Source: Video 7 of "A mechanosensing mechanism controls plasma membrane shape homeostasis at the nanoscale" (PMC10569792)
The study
The authors stretch cultured fibroblasts on an elastic PDMS membrane, release the stretch (which compresses the cells), and film how the plasma membrane and associated proteins respond.

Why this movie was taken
It is one of a set testing mutants of IRSp53, a curvature-sensing I-BAR protein. The cell is an IRSp53-/-R mouse embryonic fibroblast (IRSp53-null, with untagged IRSp53 put back) overexpressing EGFP-tagged IRSp53 without its I-BAR domain. Top row: mCherry-membrane, a plasma membrane marker (magenta in merge). Middle: ΔIBAR-GFP (green in merge). Bottom: merge. Left: cell; right: magnification of the red box. Widefield fluorescence, 60x, a frame every 3 s per the methods: relaxed, then 3 min of 5% equibiaxial stretch, then 3 min of release. The printed clock runs from 00:00 to 09:00 min. No scale bar visible.

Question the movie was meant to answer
How do the membrane marker and the mutant protein behave before, during and after stretch, and where and when does either signal change?

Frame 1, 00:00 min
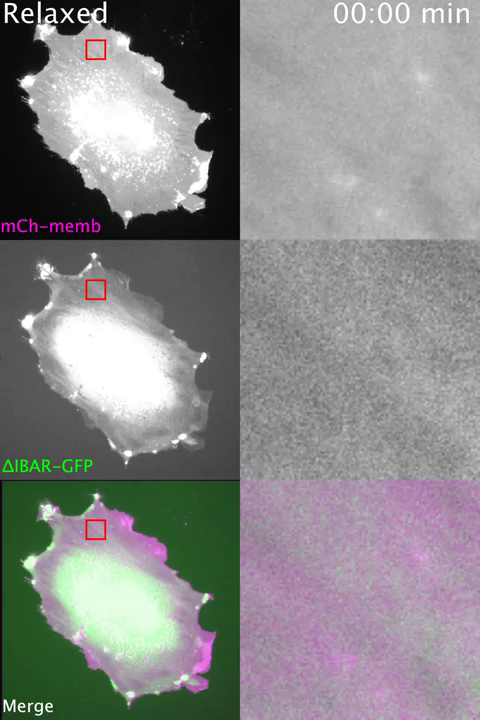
This fibroblast is spread and at rest, anchored at pointed corners with concave edges between them, an outline that suggests contractile tension borne by adhesions. Its plasma membrane is coupled to an actin cortex, and in other work on fibroblasts, stretch draws on membrane stored in folds, while release leaves surplus membrane that buckles into small evaginations, which are then reabsorbed within minutes. IRSp53 could sense these shapes: its I-BAR domain dimerises and binds negatively curved membrane, while its CRIB and SH3 regions link to Cdc42 and actin regulators. ΔIBAR-GFP lacks the curvature-binding part, so it tests whether the rest suffices for recruitment; untagged IRSp53 in the same cell remains invisible.

The membrane marker labels the thin lamella, edge ruffles and many perinuclear puncta, probably endosomes and Golgi. ΔIBAR-GFP is strongest over the thick cell body and weak in the lamella and several marker-rich ruffles, as expected of a largely cytosolic protein, since widefield signal scales with thickness. It is also bright at the corners, through either local thickness or SH3 partners. In the magnified lamella, the membrane is nearly smooth, with a few faint spots that have no clear ΔIBAR counterpart: the baseline for the stretch.

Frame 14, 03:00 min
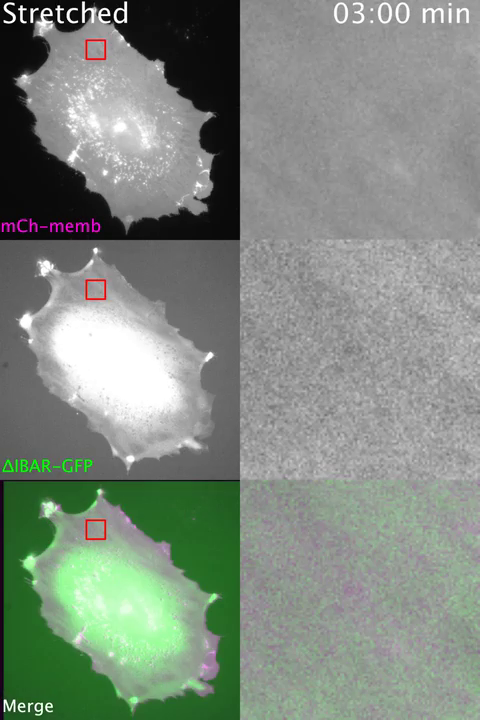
The fibroblast holds its shape through the relaxed minutes, then is pulled outward with the substrate. Its adhesive corners end 3-5% farther apart and its outlined area grows by about 5% without detaching, so most of the imposed strain reaches the cell. Folded edge membrane probably supplies part of the extra area, as ruffles do in other stretched fibroblasts (PMC4490354): the broad, marker-rich ruffles that persisted at rest have shrunk to thin ridges or fragments in the first stretched view. Raised membrane tension opposing actin-driven protrusion could also contribute, as could reduced Rac activity, which stretch causes in some other cells.

The lamella stays smooth, and its few faint membrane spots weaken. The membrane marker also dims, by about 15% over the lamella and strongly over the perinuclear region, by more than the area gain would dilute it, so a focus shift or bleaching is likely involved.

ΔIBAR-GFP stays over the cell body and at the outermost corners and forms no lamellar spots. However, its compact accumulations along the margin beside the lower corner spread into a diffuse band. They lay where the edge was folded, so unfolding of a thick edge is likelier than lost binding. Its slight lamellar rise is matched by the cell-free background, so it is not evidence of recruitment.

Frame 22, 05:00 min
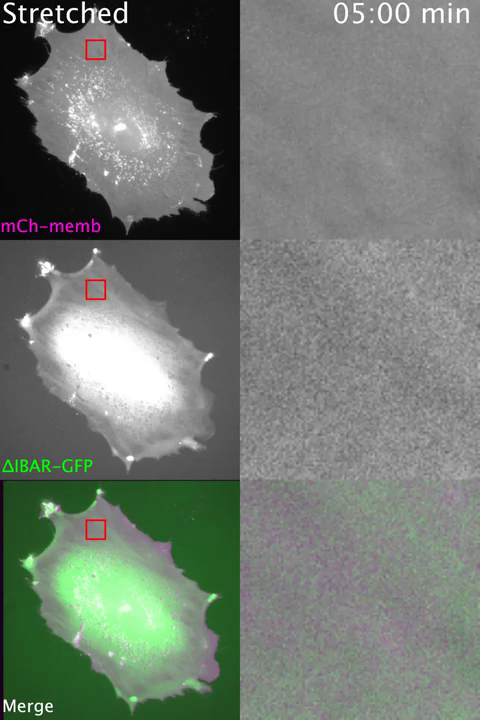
The fibroblast holds its stretched shape on its anchored corners, but its edge keeps remodelling. In the lobe beside the lower corner, the last marker-rich ruffle fragments are thinner by 04:00 and almost gone by 05:00, while the margin fills out into a smooth, rounded sheet. Because this loss continues for two minutes under held strain, passive unfolding at the moment of stretch cannot explain all of it. More likely, existing ruffles are flattening or disassembling and few new ones replace them, with their membrane probably feeding the spreading lobe. Sustained tension or altered Rac-driven actin assembly could cause this, though ordinary ruffle turnover remains possible.

The magnified lamella stays smooth, with no new membrane structures and no ΔIBAR-GFP spots. ΔIBAR-GFP keeps its cell-body and corner pattern; the strongly bright cell-body area shrinks as the background also dims, so bleaching or illumination change is likelier than protein redistribution.

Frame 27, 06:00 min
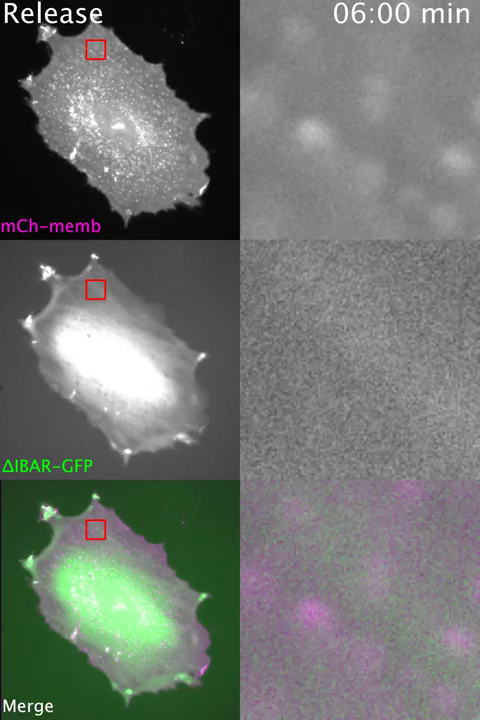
Released from stretch, the fibroblast is compressed by its recoiling substrate and now has more plasma membrane than its smaller footprint needs. Its outlined area falls by about 8% and its anchored corners move inward together without detaching, to spans about 2% shorter than at rest. The previously smooth lamella becomes dotted with discrete, rounded membrane-marker spots. They are scattered across the lamella rather than confined to the edge, and most likely are evaginations where slack membrane buckles locally away from the cortex. In other fibroblasts, release likewise packs surplus membrane into small reservoirs by a passive mechanical process (PMC4490354). Vesicles coming into focus could contribute, especially near the nucleus, but appearance across the thin sheet with release favours buckling. A marker-rich crescent also forms on the lobe beside the lower corner, suggesting that edge folding or ruffling resumes as tension falls.

ΔIBAR-GFP becomes compact again at the folded margin beside that corner, as expected if the edge thickens when strain is removed. It shows no clear matching spots in the magnified lamella, but the recoil has thrown the whole view out of focus, so weak dots would be blurred away and this says nothing yet about recruitment. Untagged IRSp53 could also be present there, unseen.

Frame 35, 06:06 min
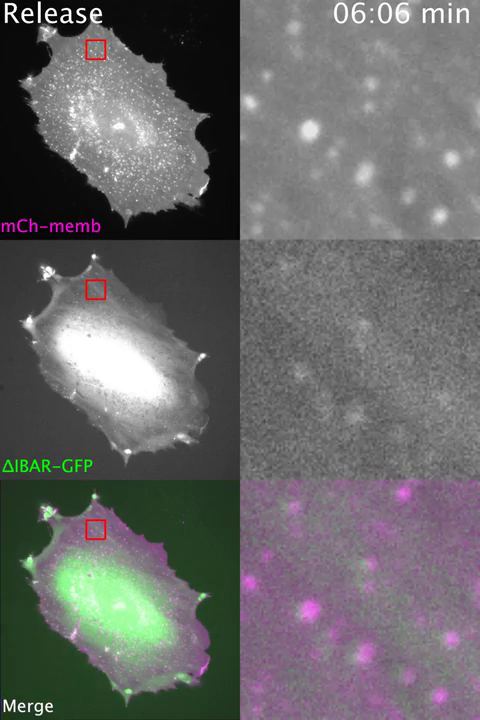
The evaginations formed at release remain fixed in place over these six seconds, as expected of membrane buckles held in a lamella rather than freely moving vesicles. The same membrane-marker spots tighten from diffuse patches into compact dots and fainter ones emerge between them. Since all sharpen together, this is mainly focus recovering after the substrate's recoil, so it cannot be read as growth or as a second wave of buckling. The cell outline and its anchored corners barely change.

ΔIBAR-GFP now shows a few faint spots in the magnified lamella, each slightly and similarly displaced from a membrane spot, probably by channel misalignment or delay. Losing the I-BAR domain therefore does not exclude the protein from evaginations. Cytosol filling the evaginations could carry in the mutant passively; weak binding through its SH3 or CRIB regions is also possible. Bleed-through alone fits less well, because some bright membrane spots lack a clear counterpart.

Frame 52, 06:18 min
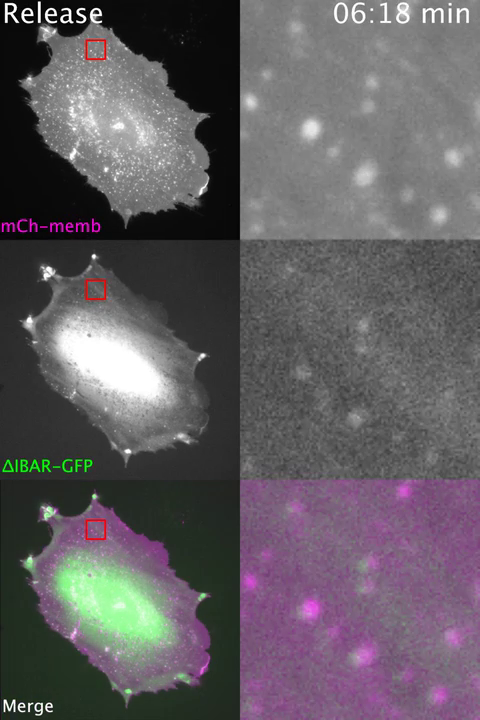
The fibroblast begins to use its surplus membrane at one free edge while still holding most of it as evaginations 18 seconds after release. The concave edge beside the magnified lamella rounds outward into a small lobe, probably by actin-driven protrusion, and membrane-marker spots in the lamella just behind it start to weaken, while those on other sides of the cell do not. This fits slack being drawn into a spreading edge, a route proposed for other fibroblasts (PMC4490354), although no actin is visible here. The spots in the magnified lamella keep their positions and brightness, and the anchored corners are steady.

ΔIBAR-GFP now marks several evaginations more distinctly: a blurred patch resolves into two dots that match a close pair of membrane spots, with the same small channel offset. The dots become clear by 06:12 and then persist, so they are not noise. The surrounding ΔIBAR signal dims meanwhile, and most dots brighten only modestly, so better focus or contrast explains this at least as well as progressive recruitment. The faint membrane pair carries nearly as much ΔIBAR as the brightest spot, further weakening bleed-through. Trapped cytosol of differing volume is a likely explanation, though weak SH3- or CRIB-mediated binding remains possible.

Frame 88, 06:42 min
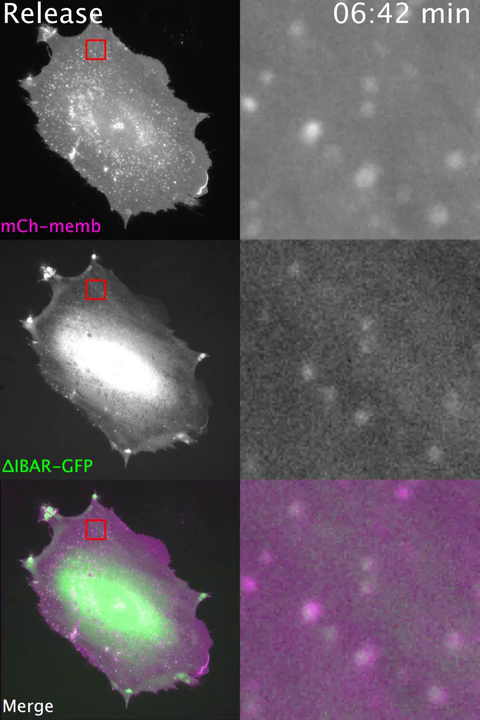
The fibroblast clears evaginations first behind its spreading free edge. By 06:42 the edge beside the magnified lamella has filled out into a rounded lobe, and many membrane-marker spots in the lamella behind it have vanished. Their median contrast is about 40% below its value at 06:06, while spots on other sides of the cell have changed little. The nearby edge remains sharp, so defocus alone is not enough; the lobe has probably taken up local slack as it protrudes. In the magnified lamella, the two buds nearest the cell body lose a quarter to a third of their signal from 06:30, whereas the brightest dim only slightly. The adhesive corners hold.

ΔIBAR-GFP now marks more of the same sites: additional dots emerge from about 06:30 and persist. At a fading bud near the cell body and at the faint bud beside the brightest one, the mutant has risen by more than half since 06:18 while membrane signal fell. That argues against bleed-through and is not easily explained by trapped cytosol in shrinking evaginations. Modest, delayed recruitment through SH3 or CRIB partners, perhaps with actin, is therefore more plausible, though darker ΔIBAR surroundings and channel focus could still create this contrast. The channel offset also shrinks, so it was technical, and the whiter merge partly reflects better overlap.

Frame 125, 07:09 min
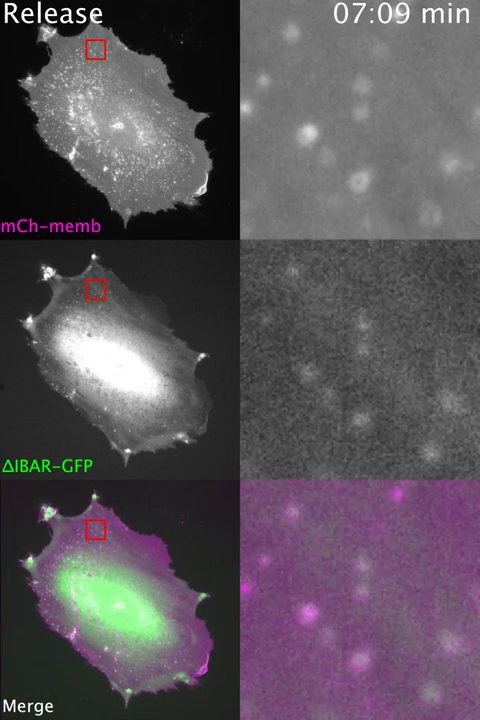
The fibroblast has lost most evaginations behind its spreading lobe 69 seconds after release, but still carries larger ones on its other sides. In the magnified lamella, the bud nearest the cell body fades further while those farther from it largely hold, so absorption probably proceeds unevenly across the cell. From about 07:00, several membrane-marker spots soften into pale-centred rings. The perinuclear punctum opens into small rings too, so this shape mainly reflects a membrane-channel focus shift rather than widening buds. Beside the lower corner, the marker-rich crescent thickens into a folded band, so ruffling seems to continue there as slack membrane becomes available.

ΔIBAR-GFP stays at the same sites without steady accumulation. It holds or slightly strengthens at two evaginations whose membrane signal fades, but weakens from about 06:54 beside the brightest one, at the faint site that earlier supported delayed recruitment. That weakens the case for general recruitment: weak, site-specific SH3- or CRIB-mediated binding remains possible, as does trapped cytosol.

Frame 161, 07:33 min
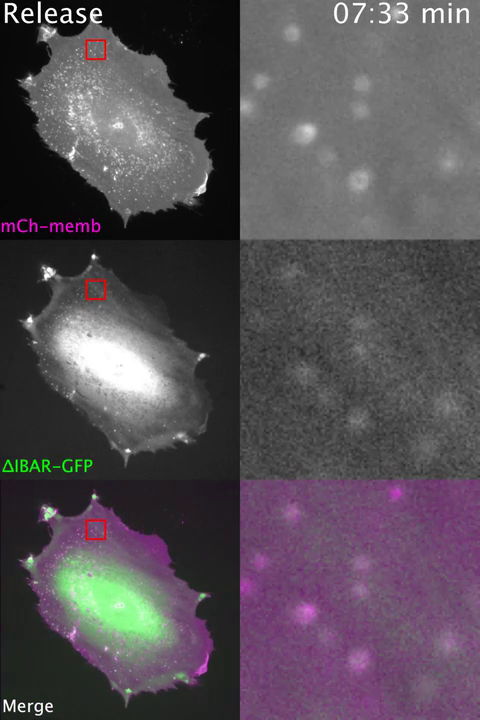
The fibroblast is probably reabsorbing individual evaginations, each at its own pace. In the magnified lamella, the membrane-marker spot nearest the cell body spreads and fades until it is almost gone by 07:33, and its neighbour on the same side also broadens and dims. Buds farther out, including the close pair and the brightest one, mostly keep their signal, so bleaching or uniform defocus is not enough, though a focus tilt could contribute. The flattening membrane is probably drawn back into the lamella as the cortex recovers.

At the vanishing site, ΔIBAR-GFP stays as a distinct dot until about 07:21, then turns diffuse and fades, so it does not outlast the bud by long. This fits escaping cytosol as well as release of weakly bound mutant. Elsewhere its dots hold, then dim slightly by 07:33, with no new recruitment. The dot beside the brightest bud recovers from a brief dip at 07:09 but settles below its earlier peak, so the mutant seen there near 06:42 was only partly retained.

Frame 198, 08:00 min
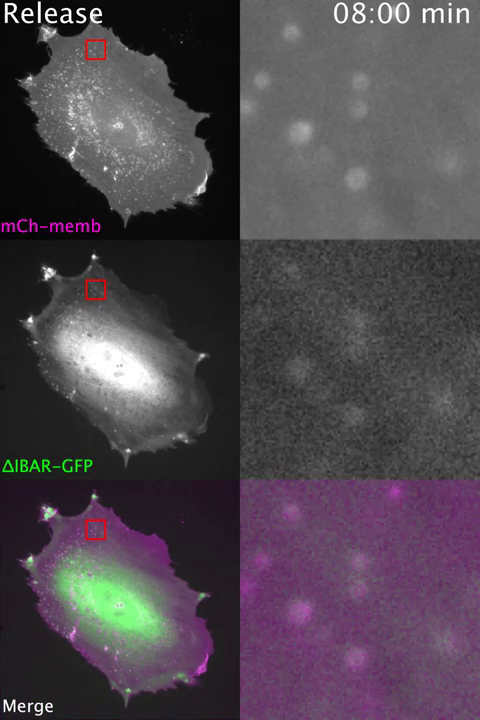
The fibroblast continues to clear its evaginations unevenly, two minutes after release. In the magnified lamella, the faint bud beside the brightest one fades almost into the surrounding membrane by 08:00, and the bud next to the site lost earlier dims to a haze. The brightest bud has also lost about a third of its membrane signal since 07:33, while the close pair and the buds toward the edge hold better. The two buds nearest the cell body went early although they were among the brighter ones at release, so location seems to matter more than size. Outline and anchored corners hold steady. The surviving spots share a similar ring or disc shape, which fits defocus.

ΔIBAR-GFP does not accumulate further. Its dot at the faint bud is lost along with the membrane signal, and from about 07:51 the dots on the close pair blur into one weak patch although both membrane buds remain. That could be release of weakly bound mutant, but bleaching and defocus probably contribute. As the saturated cell-body area shrinks, it reveals a nucleus filled with the mutant around dark nucleoli. Full-length IRSp53 leaves the nucleus dark in its companion movie, so loss of the I-BAR domain probably lets the smaller protein enter.

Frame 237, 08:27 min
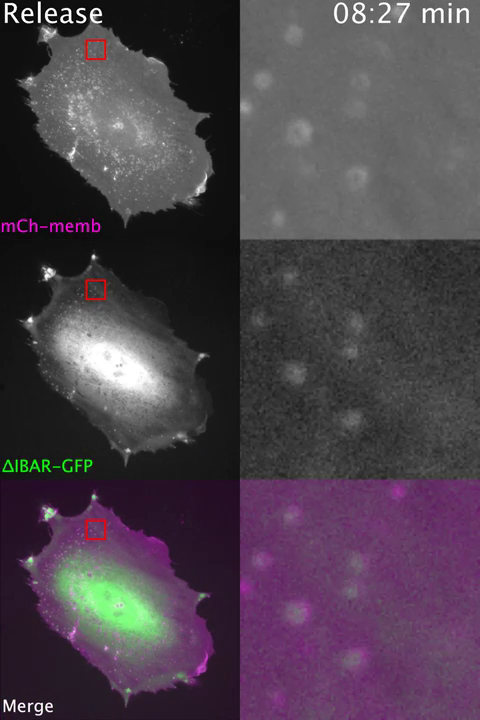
The fibroblast resumes ruffling at the free-edge lobe beside the magnified lamella while it goes on flattening evaginations. From about 08:09 a marker-rich line appears on this lobe's margin and brightens by 08:27. The lobe had already spread, so folded membrane may now be gathering where protrusion stalls or lifts. In the magnified lamella, the close pair loses membrane signal and the hazy bud toward the cell body nearly vanishes. The brightest bud persists as a ring, probably through defocus. A new membrane-marker spot emerges around 08:12 and stays, with no clear ΔIBAR-GFP counterpart. This late, it is more likely a vesicle arriving or coming into focus than a bud formed by release.

ΔIBAR-GFP regains compact dots: the pair separates again by about 08:21, and two buds near the edge of this region gain clearer dots. Because these sharpen together, refocusing of this channel is likelier than a new wave of recruitment, and the blur at 08:00 was largely technical. Still, ΔIBAR-GFP persists at the pair while its membrane signal weakens, so weak SH3- or CRIB-mediated retention remains possible, although different focus in the two channels could produce the same mismatch.

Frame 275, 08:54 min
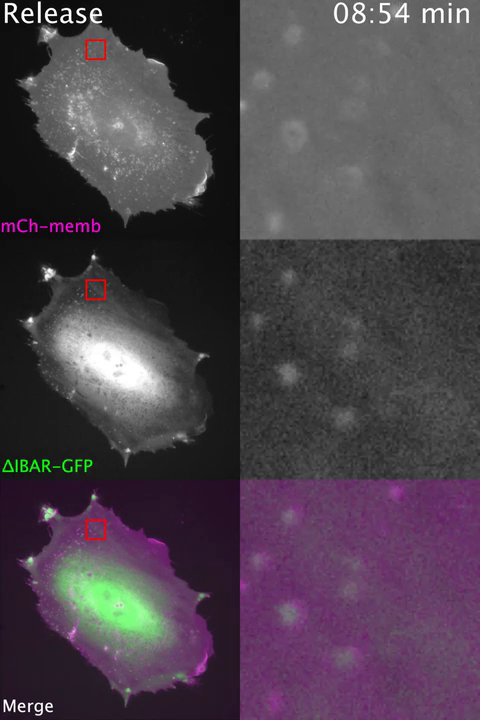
Nearly three minutes after release, the fibroblast is building a ruffle at its free-edge lobe and still clearing individual evaginations. The marker-rich margin of the lobe beside the magnified lamella grows into a bright band, about twice as bright as the flat lamella, while the overall outline and anchored corners stay put. In the magnified lamella, the close pair keeps losing membrane signal, and the well-defined bud on its cell-body side softens to a haze by about 08:45. The brightest bud remains as a wide ring and those toward the cell edge persist, so reabsorption is probably local, though uneven focus could contribute. The membrane-marker spot that appeared late, without clear ΔIBAR-GFP, brightens and elongates, more like a vesicle than a relaxing bud.

ΔIBAR-GFP now fades at the pair too, more at one member than the other, which weakens the case for lasting retention there. It stays as a distinct dot at the newly hazy bud and a compact dot inside the brightest ring. At one bud toward the edge, its dot reaches about twice its highest earlier level while the membrane spot fades. Weak SH3- or CRIB-mediated binding could explain these mismatches, and residual cytosol some of the lag, as could different focus in the two channels. No new sites gain the mutant.

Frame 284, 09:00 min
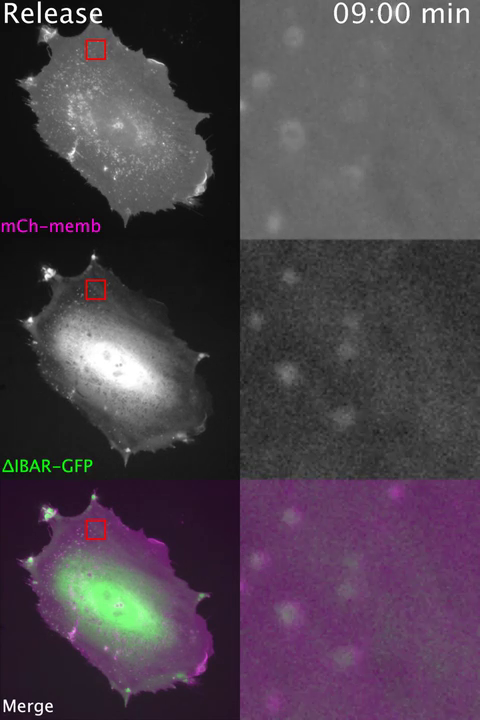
The fibroblast ends its three minutes of release with its evaginations only partly cleared. In the magnified lamella, the close pair is now barely distinguishable from the surrounding membrane, while the brightest bud, slightly fainter, and those on its far side from the pair persist in place. The anchored corners and outline are unchanged over these last seconds, and the ruffle on the neighbouring free-edge lobe remains bright. Most of the slack seems to have gone where the edge spread: the lamella behind that lobe is nearly free of spots, while other sides of the cell still carry them. The cell therefore probably absorbs slack both by edge spreading and by flattening buds in place.

ΔIBAR-GFP gains no new sites. Its dot at the pair's more persistent member stays although almost no membrane bud is left there, the compact dot in the brightest bud holds, and the dot at the hazy bud changes only within flicker. Weak SH3- or CRIB-mediated retention, perhaps with actin, remains open, and different focus in the two channels could also explain it. Overall, losing the I-BAR domain does not abolish the signal at evaginations, but without a cytosolic control, this movie cannot separate weak binding from trapped cytosol.

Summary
A spread fibroblast anchors its adhesive corners to the substrate, so strain reaches its plasma membrane and cortex. At rest (00:00) it had broad, marker-rich edge ruffles and a nearly smooth lamella. Stretch (from about 03:00) enlarged its area by about 5%. Its ruffles shrank at once and nearly vanished beside the lower corner by 05:00, probably giving membrane to the larger outline. At release (06:00) the area fell by about 8%, leaving surplus membrane, and discrete spots, most likely evaginations, appeared across the lamella. From about 06:18 one free edge spread again into a rounded lobe, and the lamella behind it was the first to lose its spots, many by 06:42 and most by 07:09. Elsewhere buds faded more slowly and at different rates, and some remained at 09:00. Ruffling resumed beside the lower corner from 06:00 and on the spread lobe from about 08:09. ΔIBAR-GFP stayed mainly over the cell body, including the nucleus, and at corners, but faint dots appeared at several evaginations after release and most of those followed outlasted the local membrane signal.

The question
Partly answered. The membrane marker responds clearly: the magnified lamella is nearly smooth at 00:00 and through stretch, dotted at 06:00, and has lost several spots by 08:00 and 09:00. ΔIBAR-GFP forms no lamellar spots before or during stretch, when its accumulations at one folded margin spread out and then return on release. At 06:00 the view is too defocused to judge. Weak dots match some buds from 06:06, are clearer at 06:18 to 06:42, blur at 08:00 and are compact again at 09:00. Losing the I-BAR domain therefore does not abolish signal at evaginations. Whether this is weak recruitment or trapped cytosol is unresolved, because focus varies and this movie has no cytosolic GFP control. The companion movie of full-length IRSp53 also shows GFP dots at buds after release, so dots alone do not distinguish the mutant.

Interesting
1. ΔIBAR-GFP outlasts the membrane marker at most buds followed here, and one bud toward the edge gains a late dot. In companion movies, one cell each, full-length IRSp53 also tended to lag, whereas the I-BAR domain alone and the SH3 mutant W413G mostly fell with or before the membrane. This suggests SH3-mediated retention, perhaps with actin. Low confidence, because focus and bleaching differ between channels and movies. Test with ratio imaging against cytosolic GFP, an actin reporter, and SH3 or CRIB mutants made in ΔIBAR.

2. Evaginations clear first behind the re-spreading edge, where median spot contrast falls to about a quarter by 07:33, while elsewhere about two thirds or more remains. Initial spot brightness does not predict the order. Protrusion may draw in nearby slack, as proposed for other fibroblasts (PMC4490354). Moderate confidence in the pattern, as later focus drift could exaggerate it; low in the cause. Test with z-stacks, actin imaging, and Arp2/3 or formin inhibition.

3. Edge ruffles shrink under stretch and partly return after release, suggesting they store membrane or that tension limits protrusion. At rest, several marker-rich ruffles carry little ΔIBAR-GFP, perhaps because entry needs the I-BAR domain or because they are thin. Moderate confidence in the ruffle change, low in the mechanism. Test with tension and Rac sensors, unstretched controls and full-length IRSp53.

